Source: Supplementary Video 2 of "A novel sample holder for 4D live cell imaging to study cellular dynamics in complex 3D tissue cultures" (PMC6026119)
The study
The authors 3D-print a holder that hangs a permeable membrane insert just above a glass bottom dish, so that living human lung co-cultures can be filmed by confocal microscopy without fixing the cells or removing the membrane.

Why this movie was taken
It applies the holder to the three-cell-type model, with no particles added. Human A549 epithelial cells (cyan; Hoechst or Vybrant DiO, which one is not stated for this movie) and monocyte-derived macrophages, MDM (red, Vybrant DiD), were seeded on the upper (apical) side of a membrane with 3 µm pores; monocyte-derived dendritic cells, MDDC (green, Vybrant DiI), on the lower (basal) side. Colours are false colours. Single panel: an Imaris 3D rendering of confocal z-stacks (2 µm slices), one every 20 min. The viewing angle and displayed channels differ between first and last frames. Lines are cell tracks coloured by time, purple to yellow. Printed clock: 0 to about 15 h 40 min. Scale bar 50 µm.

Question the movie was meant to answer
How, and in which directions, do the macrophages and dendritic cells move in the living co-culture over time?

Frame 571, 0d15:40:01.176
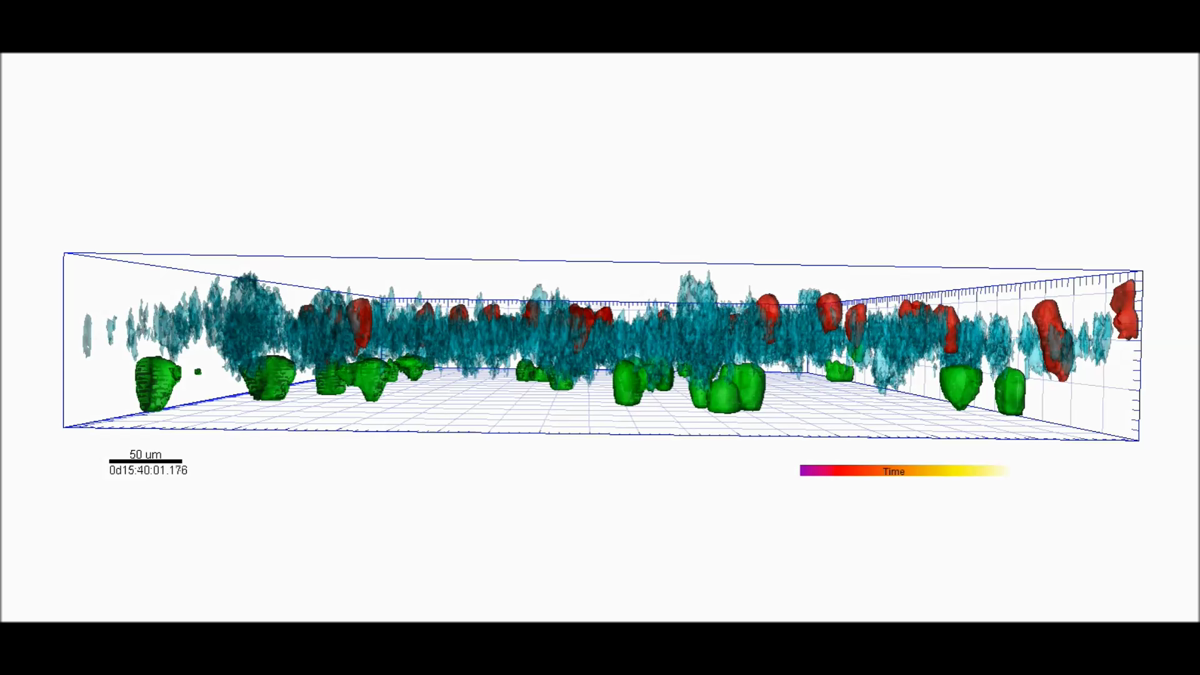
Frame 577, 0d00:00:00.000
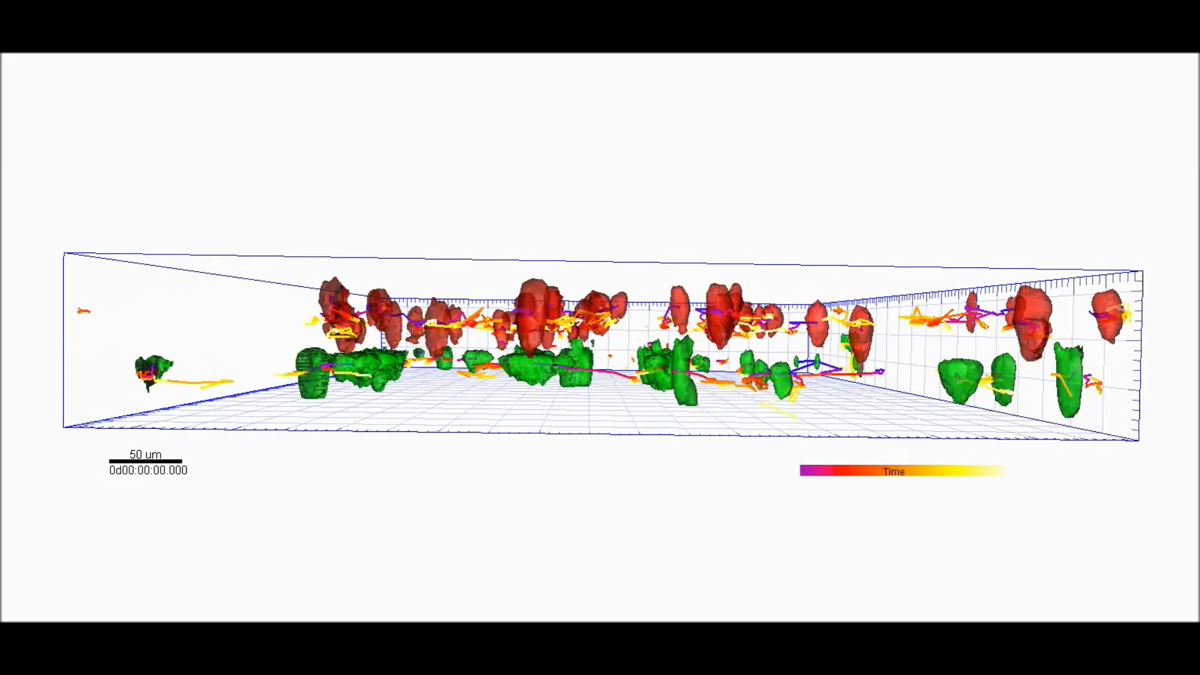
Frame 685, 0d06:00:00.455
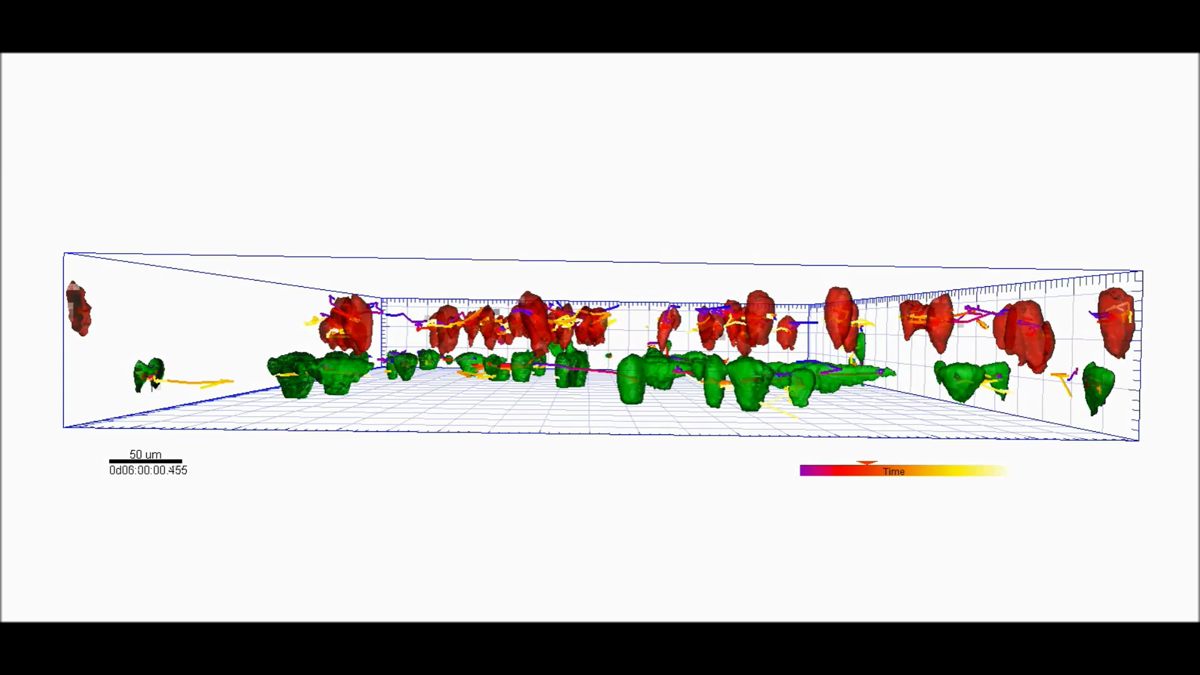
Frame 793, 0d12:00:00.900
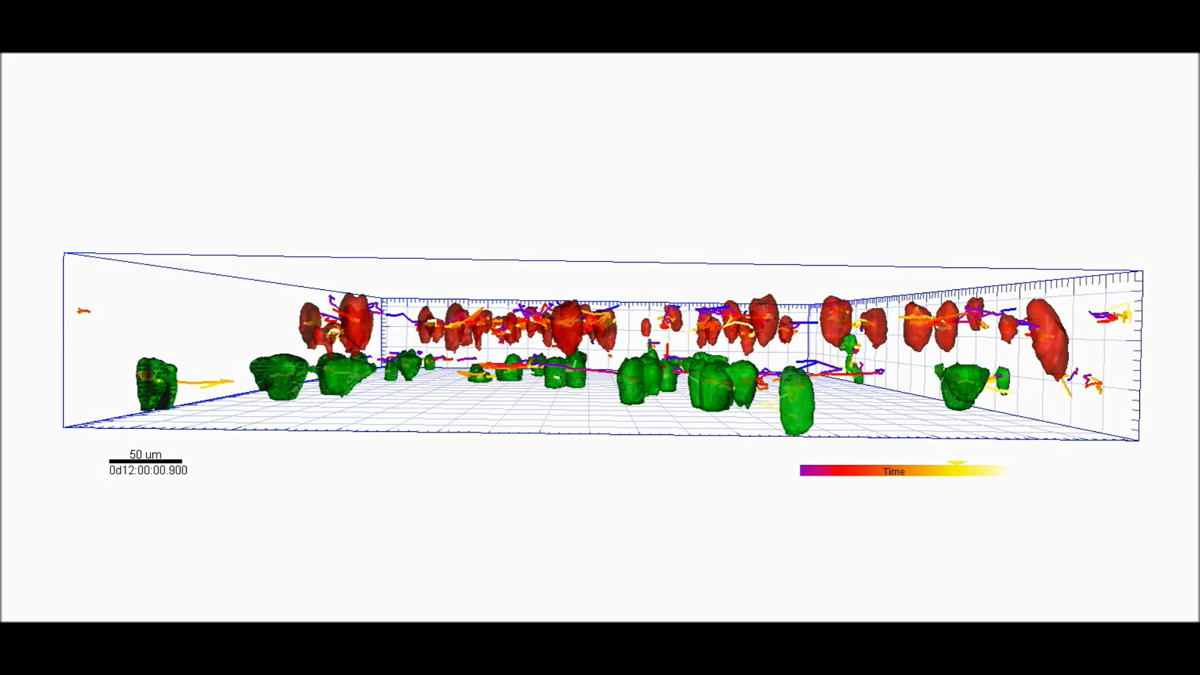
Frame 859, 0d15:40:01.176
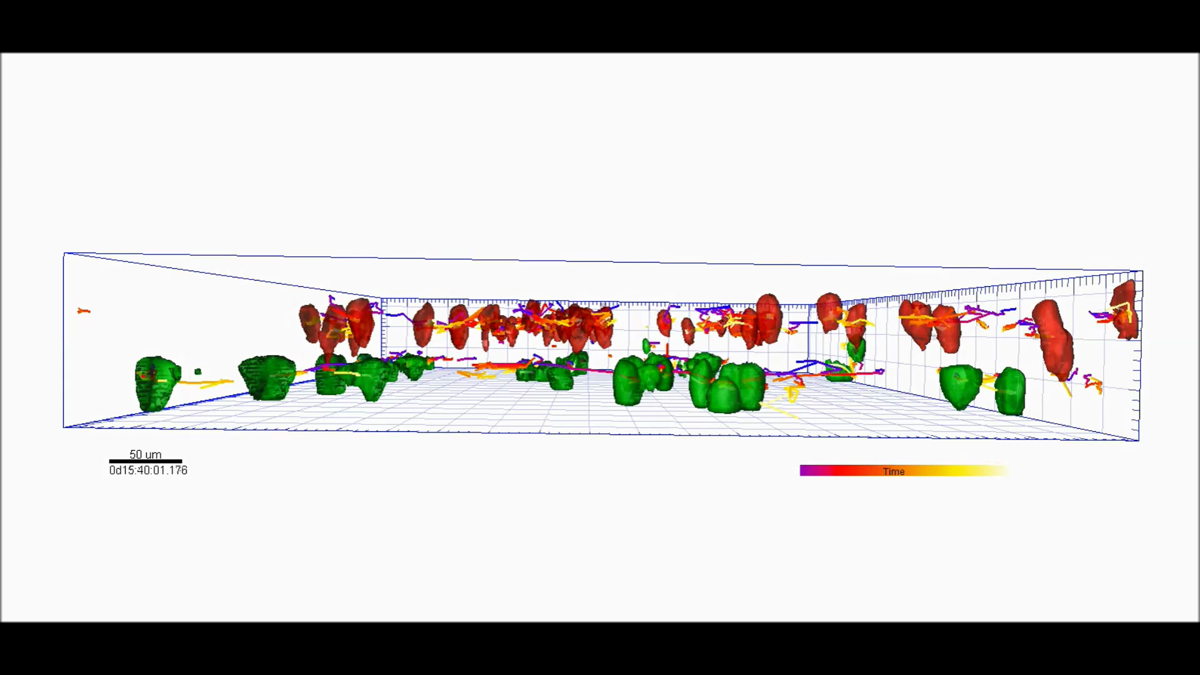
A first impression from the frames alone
MDDC signal returns between the layers at several separate sites, each beneath MDM. Seen: MDDC signal rises toward the lower ends of MDM at three or so places, not one. Site (a) is present from the start, shortens by about 9 h, is tall at 12 h, drops at 12 h 40 min and returns as fragments. Site (b) shows small pieces from about 11-12 h that become a distinct upright body by 15 h 40 min. Site (c) has a lobe among MDM ends early and a spike again near 14 h. Notes 7 and 11 treated the rear pieces as probably one place; the sheets suggest that (a) and (b) are distinct. Short vertical track pieces lie near the rear sites. Known: MDM and MDDC form transepithelial processes in related co-cultures. Inference: MDDC may reuse certain pores or places under MDM as probing sites, extending and retracting over hours. MDM are dense at the rear, so overlap by chance, dye crosstalk and axial blur are strong rivals.

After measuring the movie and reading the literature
Dendritic-cell columns between layers, not all beneath macrophages
Dendritic-cell dye does rise between the two immune-cell layers at three separate places, but rebuilding their 3D positions from two camera angles puts the clearest one about 66-91 µm from the nearest detected macrophage in all 48 timepoints, so "each beneath a macrophage" does not hold.

Dendritic cells hang below the porous membrane and macrophages crawl on the epithelium above. The first reader saw green dendritic-cell signal climbing between the layers at three places, each under a macrophage, and suggested favoured pores reused for probing.

The decisive tests of cause (raw sections, single-dye controls, a labelled membrane) cannot be run on a rendered movie. Position can be tested, and it goes against the claim: 1 of 3 sites is credibly near a macrophage, 1 is not, and 1 is undecided.

The green signal is present at all three places. A side view squeezes some 400 µm of depth into one picture, but the movie shows the same timepoints from a higher angle, so I solved both cameras from the drawn box (0.83 px error).

Site (a), the most striking, is a narrow column near the right wall, found in 48 of 48 timepoints with its top at 28-44 µm. Other dendritic cells mostly end at 23-31 µm, though that comparison was not like for like and one reached 34.5 µm. The macrophage that seems to cap it at time zero is about 190 µm away. The nearest detected macrophage is 66-91 µm away at every timepoint. Its fall and return is partly the rendered column breaking in two. Site (b) changes from a tip to a detached piece, but the nearest macrophage could be 17 or 62 µm away. Site (c) is about 2-10 µm from a macrophage early and 11-25 µm late. Chance alone puts one within 25 µm of a random point 36% of the time. Gap signal is no more often under red than after sliding the red layer sideways (0.654 against 0.678), a weak test because it uses projections. Hidden macrophages could be missed.

So "each beneath a macrophage" fails, and the idea of reused sites is unsupported. What site (a) is remains untested: a tall or blurred cell at the field edge, epithelial dye or debris, or a true process.

The paper already reports dendritic-cell protrusions that touch a macrophage and retract within about 40 min. Video 3 probably shows this same culture from the rear, with site (c) falling on the published contact, but the match is mediocre. Processes toward the lumen and macrophage networks are known from a related co-culture. What is left is one long-lived column without a detected macrophage partner, from one site in one culture.

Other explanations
1. MDDC reuse certain pores or places under MDM (first reader). Against: site (a) has no MDM in 48/48; shift test shows no excess. For: site (c) is near MDM early and late, though MDM are dense there. No membrane or pores are drawn. About 7%.
2. MDM dye bleeding into the MDDC channel as the general cause. Against: green at site (a) without MDM; channels recorded sequentially. Not tested at (b) or (c). About 3%.
For what site (a) itself is (shares of one total):
3. A549 dye, debris or autofluorescence in the upper piece: it lies among A549 signal at the field edge and is fragmentary. About 30%.
4. A tall or axially blurred basal MDDC, broken up by surface thresholding: most cells look elongated in z, one other MDDC reached 34.5 µm, and the comparison of tops was not like for like. About 40%.
5. A real MDDC process into the epithelium without an MDM target. About 30%, untested.

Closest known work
Nearest known, opened: PMC6026119 (source): MDDC protrusion toward MDM and retraction, filmed live, one contact of about 40 min. Left over: a column at one site followed for 15.7 h without a detected MDM partner.
PMC2039730 (passages opened): in a triple co-culture MDDC form fine processes toward the luminal side and an interdigitating network with MDM, citing Blank 2007. Same kind of structure; differs in particle exposure and in not following one site for hours.
PMC2770470 (not opened; abstract opening): MDM/MDDC transepithelial network in a 16HBE model.
PMC10202956 (not opened; abstract opening): podosome protrusion-retraction cycles, a different structure.
Blank 2007 was not available to open.

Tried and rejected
Taking side-view overlap as "under": rejected after two-view reconstruction. MDM crosstalk as general cause: rejected by site (a). A single depth for site (b): three fit and the piece could not be picked out in the top view. The column bottom before about 6.5 h: contaminated by a long MDDC in front, so only its top is used. Pose of Video 3: unconstrained search nearly tied, chosen pose failed by eye, first constrained fit inconclusive, last one favours the rear view.

